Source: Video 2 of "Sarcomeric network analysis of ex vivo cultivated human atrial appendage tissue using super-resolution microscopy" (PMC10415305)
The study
The authors cut living 250 µm slices from left atrial appendages removed during heart surgery from patients with atrial fibrillation. They keep the slices on semi-porous inserts at an air-liquid interface for up to 10 days, and follow metabolic activity, sarcomere organization and gene expression over time.

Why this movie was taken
It is a supplementary recording of a cultured slice under basal conditions, with no electrical stimulation, at day 3 (72 h after the start of culture). It is a single-panel, greyscale bright-field recording with no fluorescent marker; contrast comes from the tissue itself. Three black arrows, added by the authors, mark the area of cardiomyocytes they want the viewer to watch. Scale bar 100 µm. No clock is printed and the frame interval is not given. The day is not printed either; it is taken from the supplementary video number and legend.

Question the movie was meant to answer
What, if anything, do the cardiomyocytes in an unstimulated slice do after three days in culture, and where in the field?

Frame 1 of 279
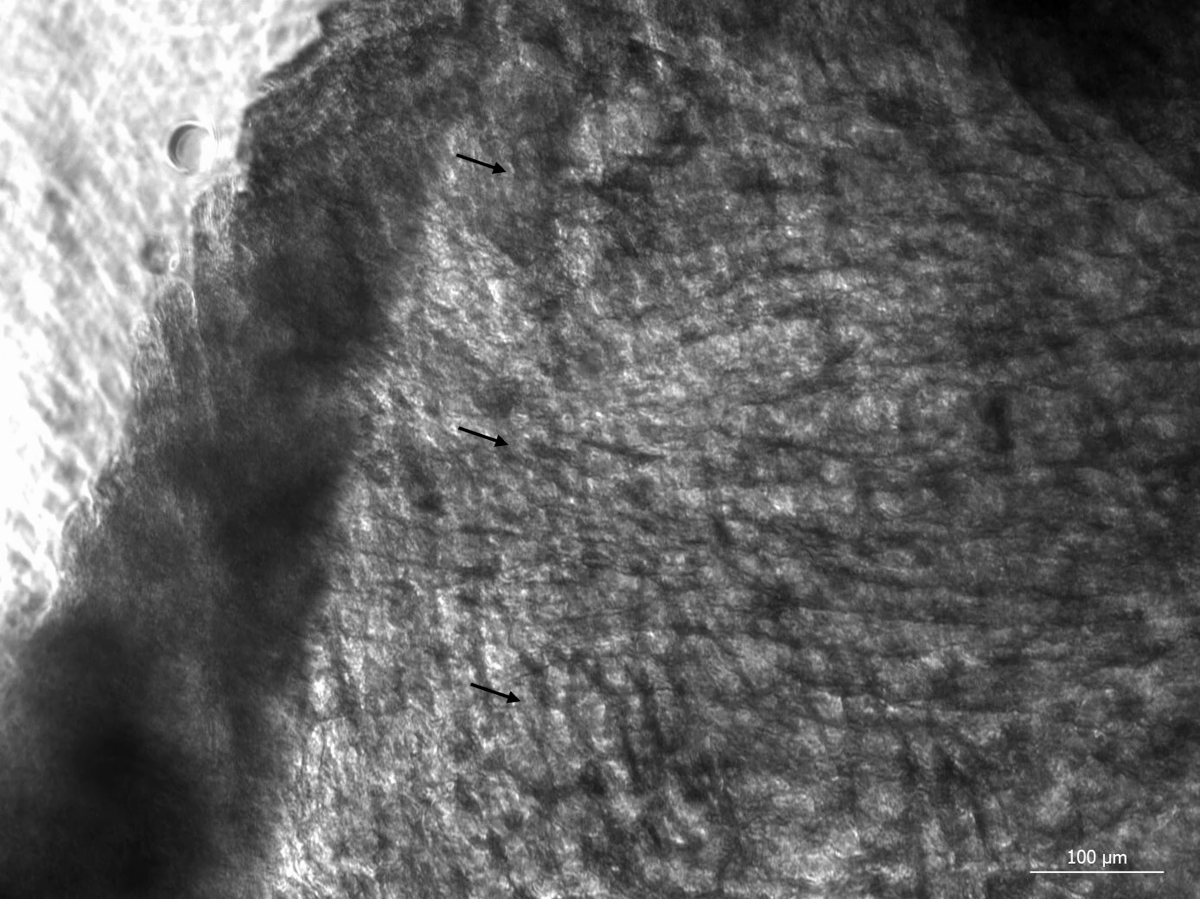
This is a living slice of human left atrial appendage, a sheet of cardiomyocytes bundled together with fibroblasts, vessels and collagen. Strands in the interior run roughly parallel away from the cut edge and turn more steeply in the lower part of the field, consistent with the interwoven muscle bundles of an appendage. The dense band along the edge lets little light through, so the tissue there is probably thicker, folded or rich in connective tissue. The arrows point to thinner tissue just inside it.

In the heart, atrial myocytes wait for a wave from the sinus node. Depolarization opens L-type calcium channels, calcium release from the sarcoplasmic reticulum follows, and myosin pulls on actin, while gap junctions pass excitation to neighbours. This slice has lost its nodal input and receives no pacing, so any beat would have to start within it, perhaps from calcium leak driving the sodium-calcium exchanger, which other work links to atrial fibrillation.

At day 3 the tissue still holds together, with its fibrous grain preserved. One still frame cannot show whether the myocytes are contracting, nor can sarcomeres be resolved here. The test is whether the marked tissue shortens and relaxes repeatedly, and whether neighbouring tissue moves with it.

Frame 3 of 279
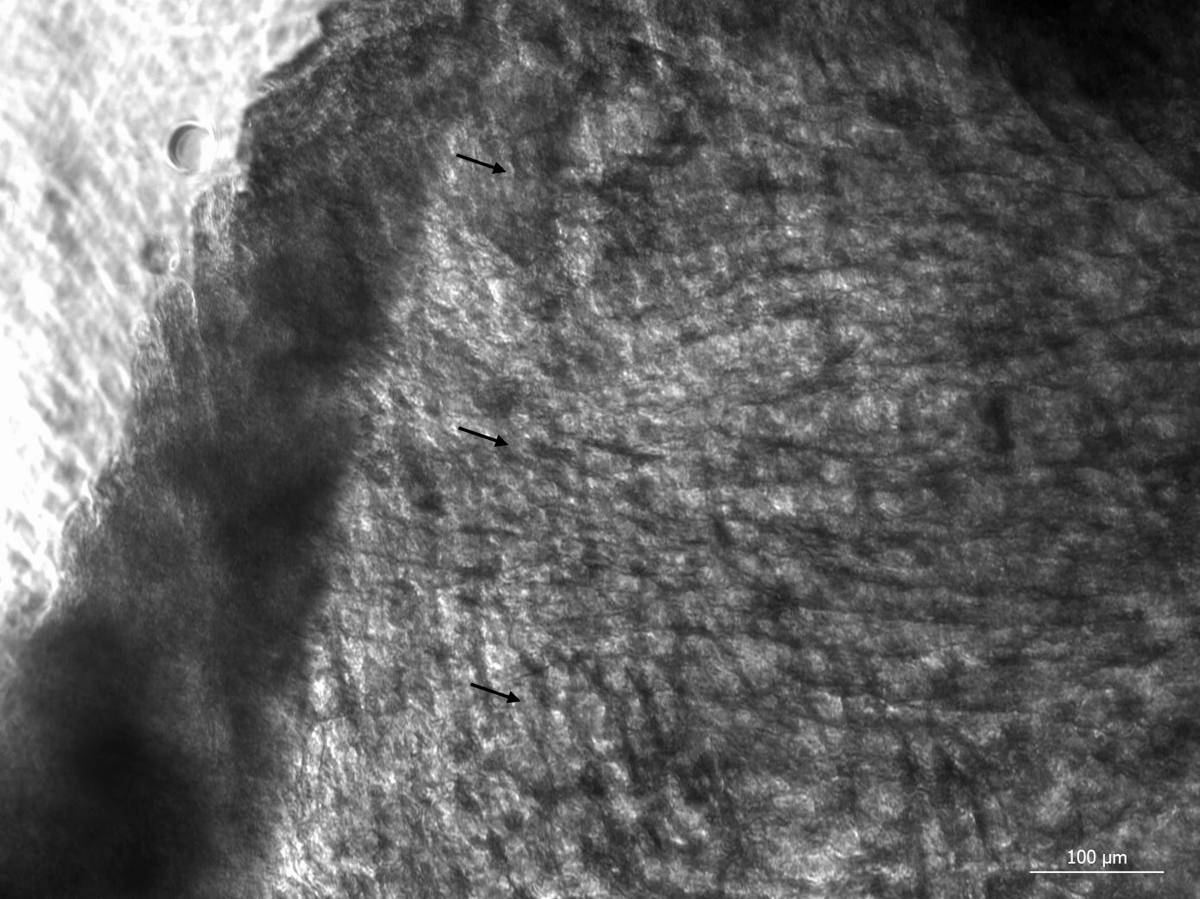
The myocytes are already contracting or relaxing. Over these first three frames a long narrow strip of muscle, running alongside the dense edge band 50-100 µm deeper than the arrow tips, changes shape along its whole length. Muscle beside the lower arrow slides about 0.8 µm away from the middle of the strip, muscle by the upper arrow moves about 0.2 µm the opposite way, and the tissue on the two sides is drawn together by about 0.3 µm. The deep strands and the dense edge band barely move, so this is not drift of the whole slice.

Narrowing with lengthening is how nearly incompressible muscle deforms when calcium lets cross-bridges cycle, or when they let go. Which phase this is depends on the fibre direction. If the active myocytes lie along the visible strands, which cross the strip near the middle arrow, drawing the sides in is shortening. If hidden fibres run along the strip, it is lengthening. One swing does not yet show a beat; the tissue has to return.

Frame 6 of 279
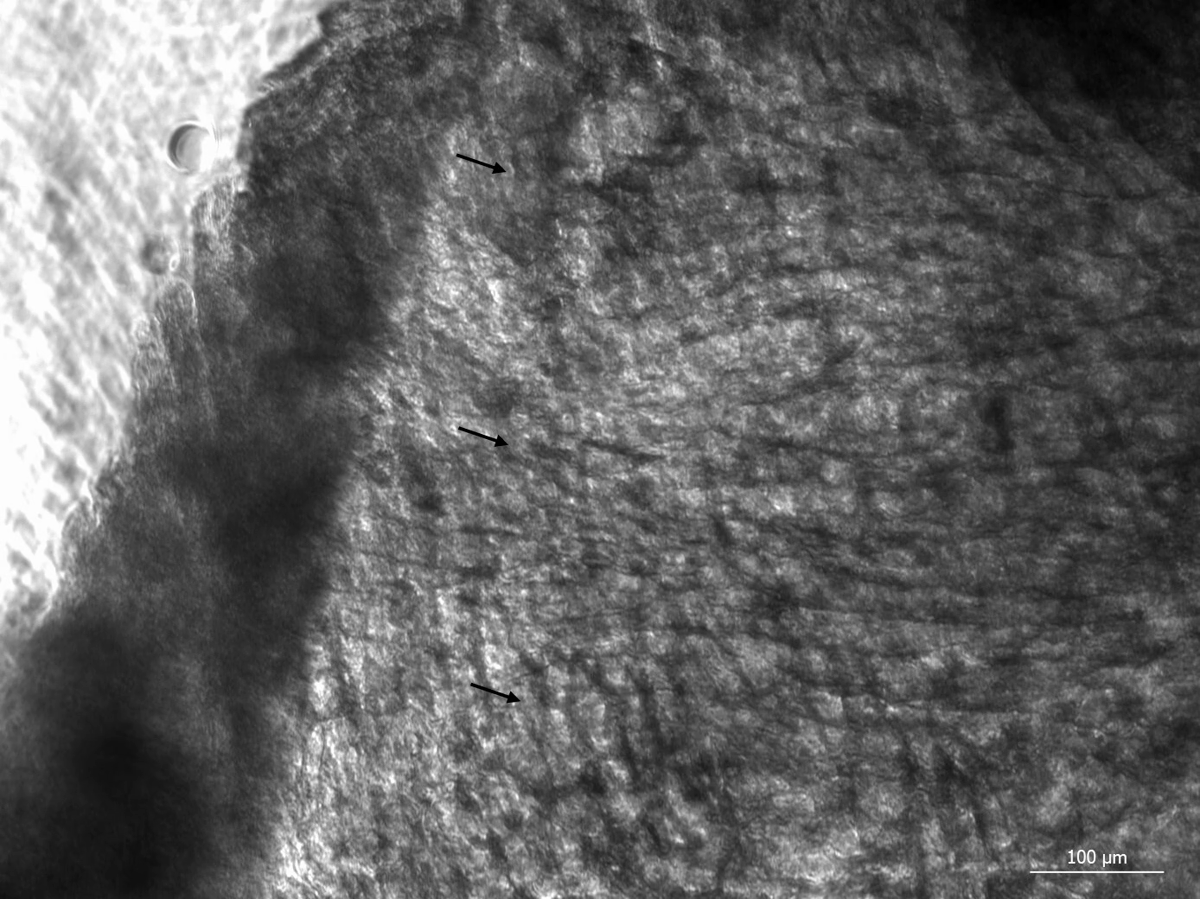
The strip of myocytes now reverses its movement, which makes a beat much more likely than passive settling. Muscle by the lower arrow slides back by nearly 0.9 µm between frames 3 and 6, muscle by the upper arrow returns about 0.3 µm the other way, and the two sides that had been drawn in move apart again. All three sites reverse together, between frames 3 and 5, and the texture along the whole strip changes with them, not only between the upper and middle arrows. Deeper strands and the edge band hold nearly still.

A reversal so soon after the first swing fits calcium rising and then being cleared, with cross-bridges attaching and detaching and titin and collagen supplying recoil. The joint timing suggests that the cells share one trigger, probably an action potential passed through gap junctions, or that one shortening part pulls the rest mechanically. Which half of the movement is the shortening remains open.

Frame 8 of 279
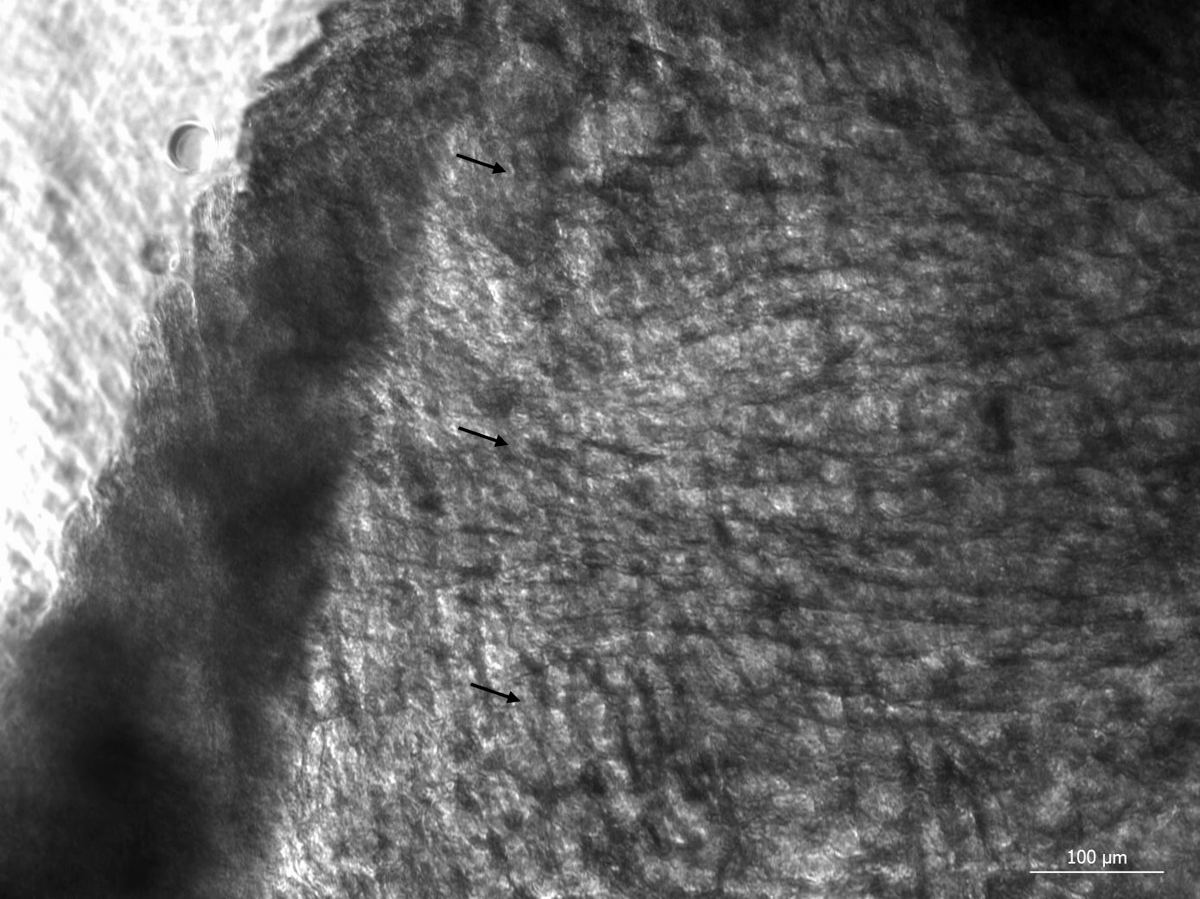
The strip of myocytes reaches the turning point of its first cycle and almost stops. Between frames 6 and 8 the muscle near the lower and upper arrows shifts by only about 0.15 µm, bringing the two ends of the strip to their closest approach, while the separation of its sides no longer changes. The texture inside the strip still alters a little, mostly above the middle arrow, but the deep strands and edge band are quiet.

The pause could be the rest between beats, with SERCA refilling the sarcoplasmic reticulum and the sodium-calcium exchanger exporting the remainder, or the peak of shortening if the active fibres run along the strip. Bright-field displacement alone cannot separate these. Either way, the tissue has gone out and come back within about five frames, as expected of contraction followed by relaxation. A second swing along the same path would show that this is repeated beating.

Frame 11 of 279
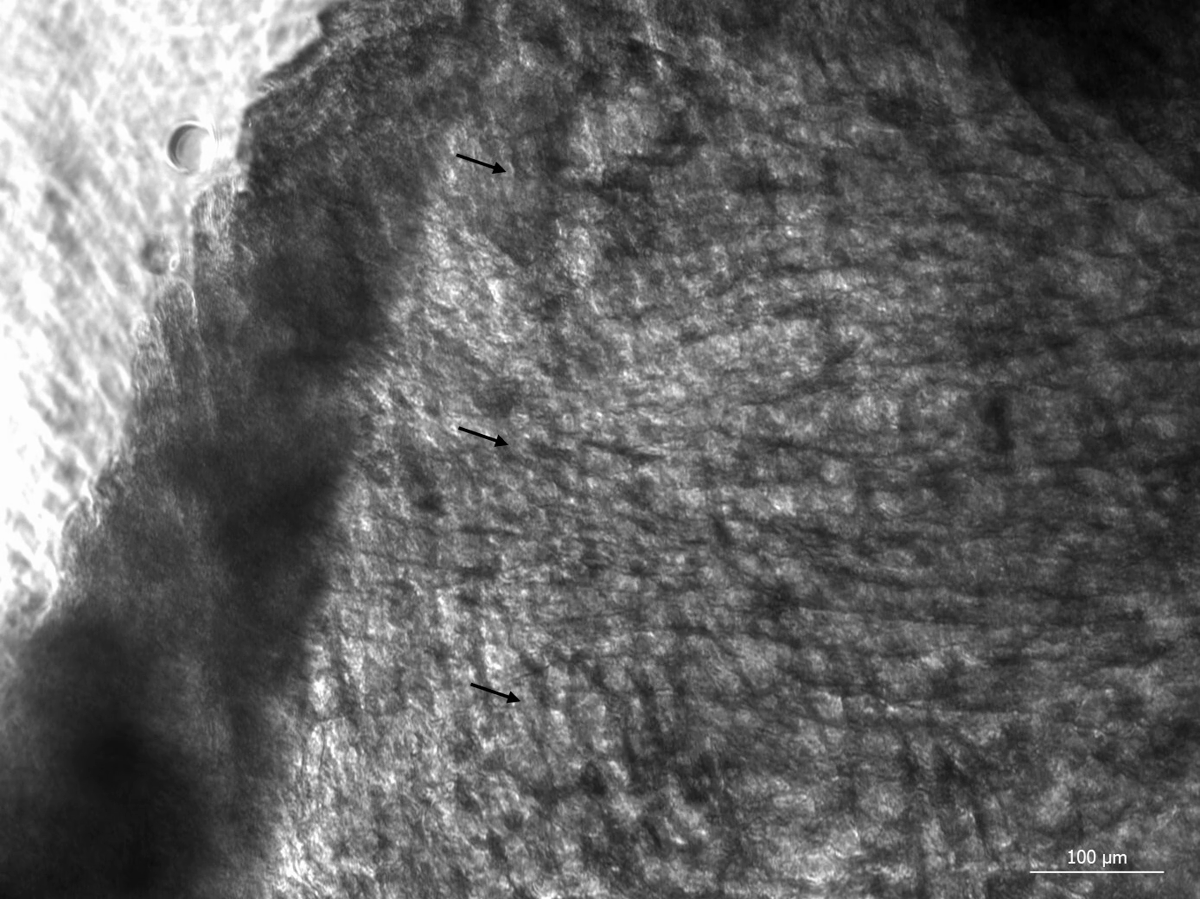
The strip of myocytes beats a second time. From frame 8 to frame 11 the muscle by the lower arrow again slides away from the middle of the strip by about 0.8 µm, the muscle by the upper arrow moves about 0.3 µm the opposite way, and the sides draw together by nearly 0.3 µm. The path matches the movement of frames 1 to 3 and comes about nine frames later, so the tissue is following a repeated cycle and not settling.

Upper and lower parts start within the same frame, so no spreading wave can be resolved. Electrical conduction through coupled atrial muscle would probably cross this distance too quickly to see. Mechanical pull from one active part would also look simultaneous. The quiet muscle further inside shows that the excitation, or at least effective shortening, stays within or near the strip. With no pacing, the trigger must arise inside the slice.

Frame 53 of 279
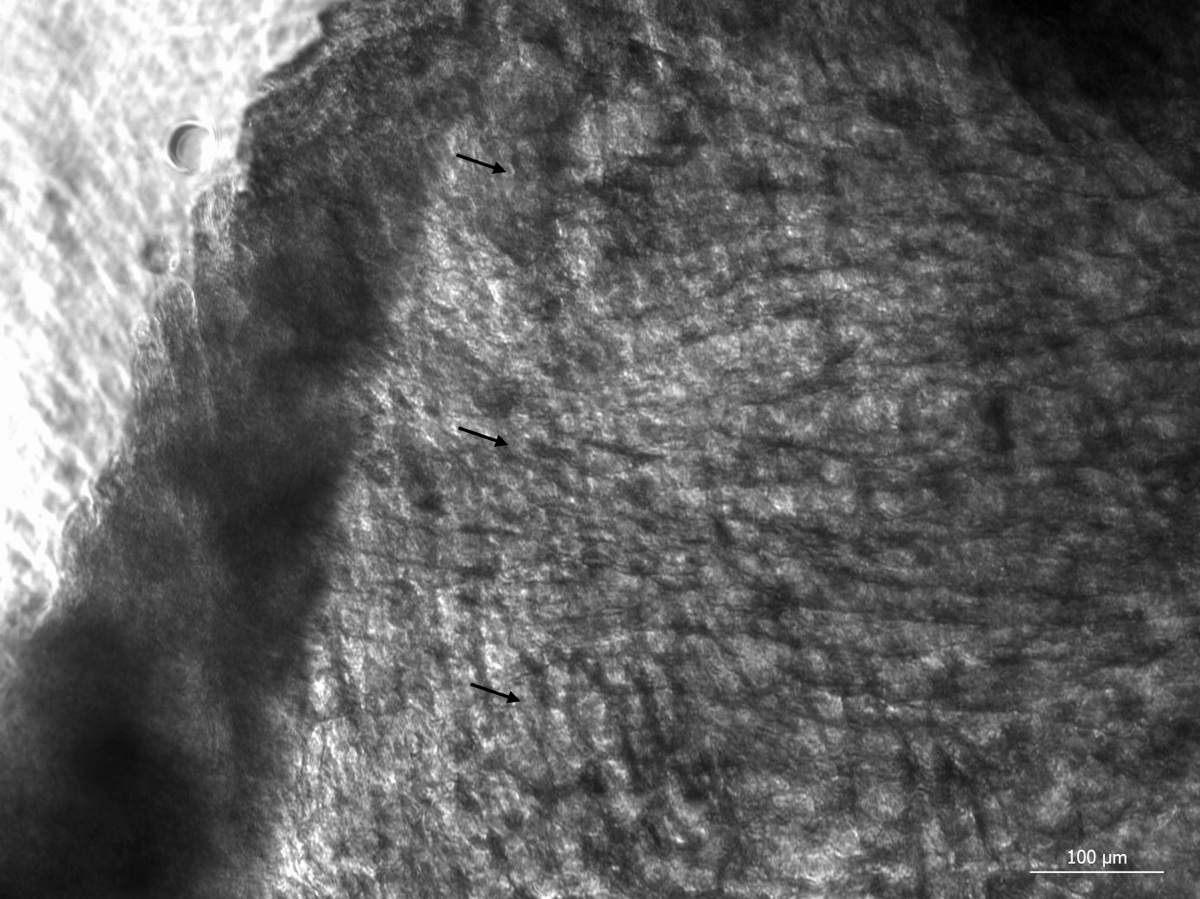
The strip's beat weakens for about twenty frames and then recovers. From about frame 13 to 34 the coordinated movement of its ends falls to about a third of its later size, and the upper and lower parts follow each other less closely. Yet the fine texture inside the strip keeps changing at nearly full strength. The myocytes therefore have probably not stopped; more likely they shorten out of step, so their pulls cancel. Beats too weak to deform the tissue are another possibility.

Coordinated beating is clear again from about frame 35, with swings near frames 40 and 49, and by frame 52 the ends make their strongest approach so far. Loss and return of a shared rhythm fits coupling or excitability near its limit. In rat trabeculae, calcium waves in neighbouring myocytes can become synchronised with time and trigger a contraction of the whole muscle (PMC6062622), but without calcium imaging I cannot say that this happened here. Deep strands remain still.

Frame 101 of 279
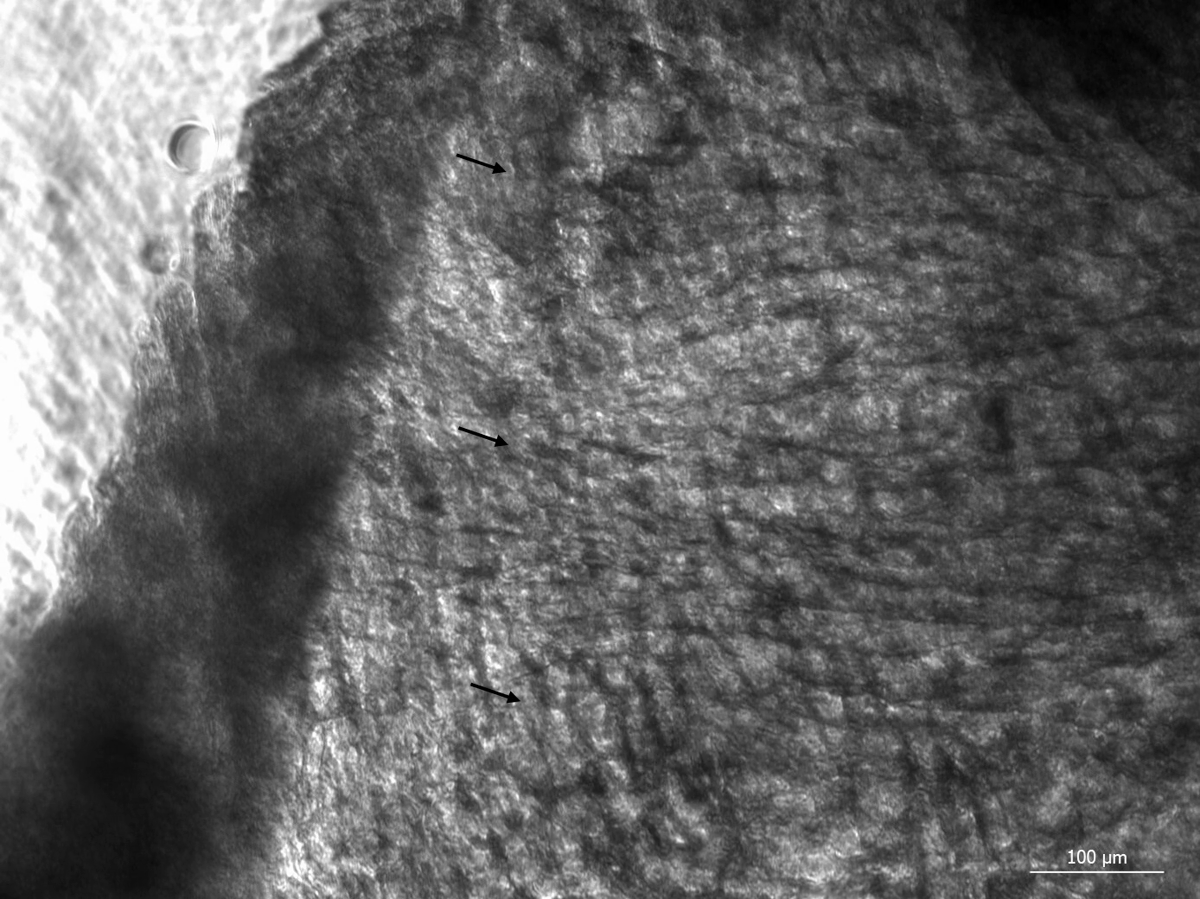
The strip of myocytes now beats repeatedly and together, about six times between frames 53 and 101, usually 9-10 frames apart with one shorter interval of five. Muscle by the lower arrow swings by up to about 1.8 µm and that by the upper arrow by up to 0.6 µm in the opposite direction. The sides draw in and spread in step, most strongly around frames 85 to 89 and 95 to 99.

The force reaches beyond the strip. Tissue towards the edge and deeper inside is pulled toward it and released, fading over roughly 100 µm, and even the dense edge band shifts by about 0.2 µm. This graded, simultaneous decline looks like passive stretch through collagen and intercalated discs, not recruitment of more muscle.

Repeated reversal implies enough ATP to detach cross-bridges and pump calcium between beats. The still muscle further in may be uncoupled, or too large an electrical load for a narrow strip to excite; such source-sink mismatch is a known cause of conduction failure (PMC4217357).

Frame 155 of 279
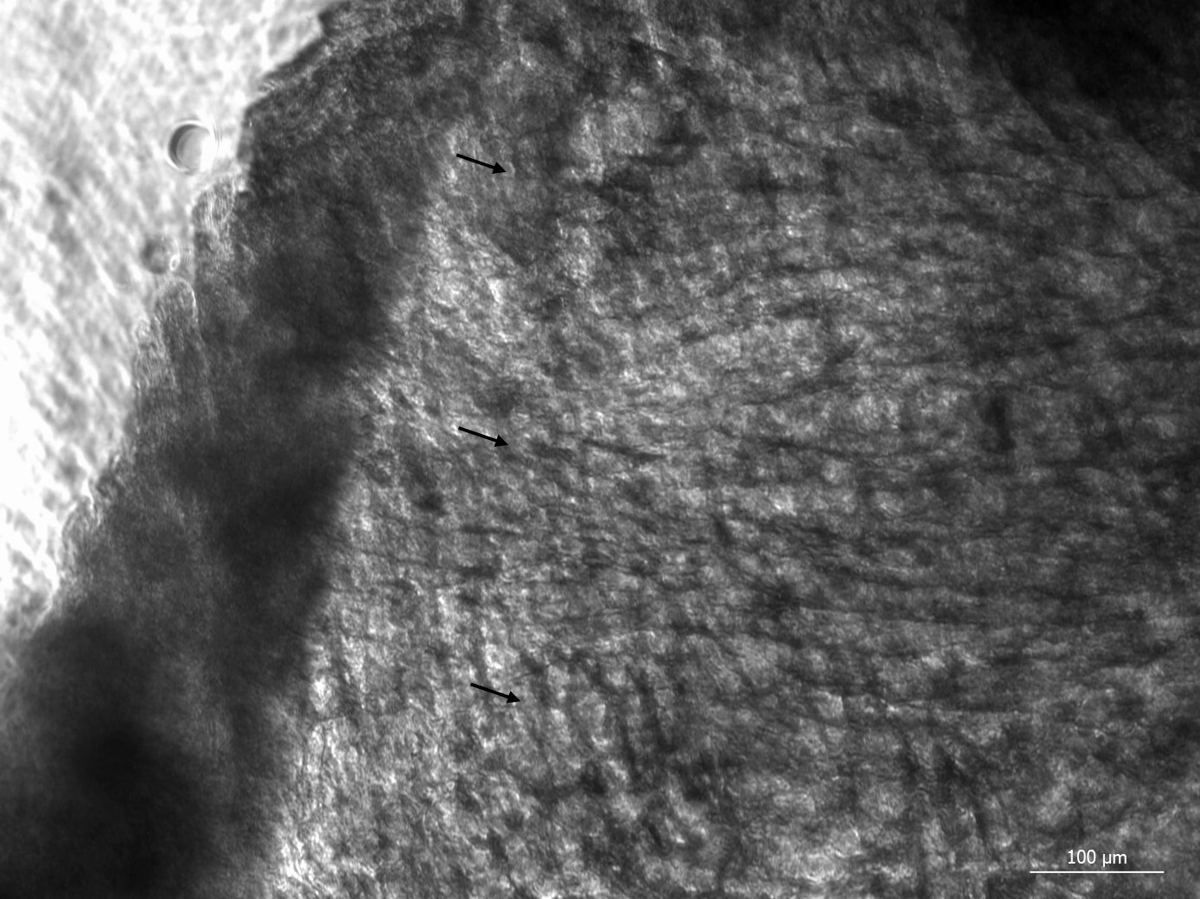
The strip of myocytes keeps beating, but its rhythm is uneven. Around frames 116 to 136 the beats come only 6-8 frames apart and some of them barely move the tissue. After a longer interval of eleven frames, the ends separate widely at frame 147 and approach again by frames 152-153, a swing of more than 2 µm. The rounded dark area above the middle arrow that stands out near frames 146 to 147 and fades by 149 changes with this strong beat.

Closely spaced beats could be weak because release channels or the calcium store have not recovered, or because fewer cells fire together. The movie cannot distinguish these, and this few beats do not establish that interval sets strength. An irregular rhythm argues against a steady pacemaker and fits triggered activity, variable conduction or several competing sources. Upper and lower parts still move as one, the deep strands remain quiet, and nothing suggests run-down or lasting shortening.

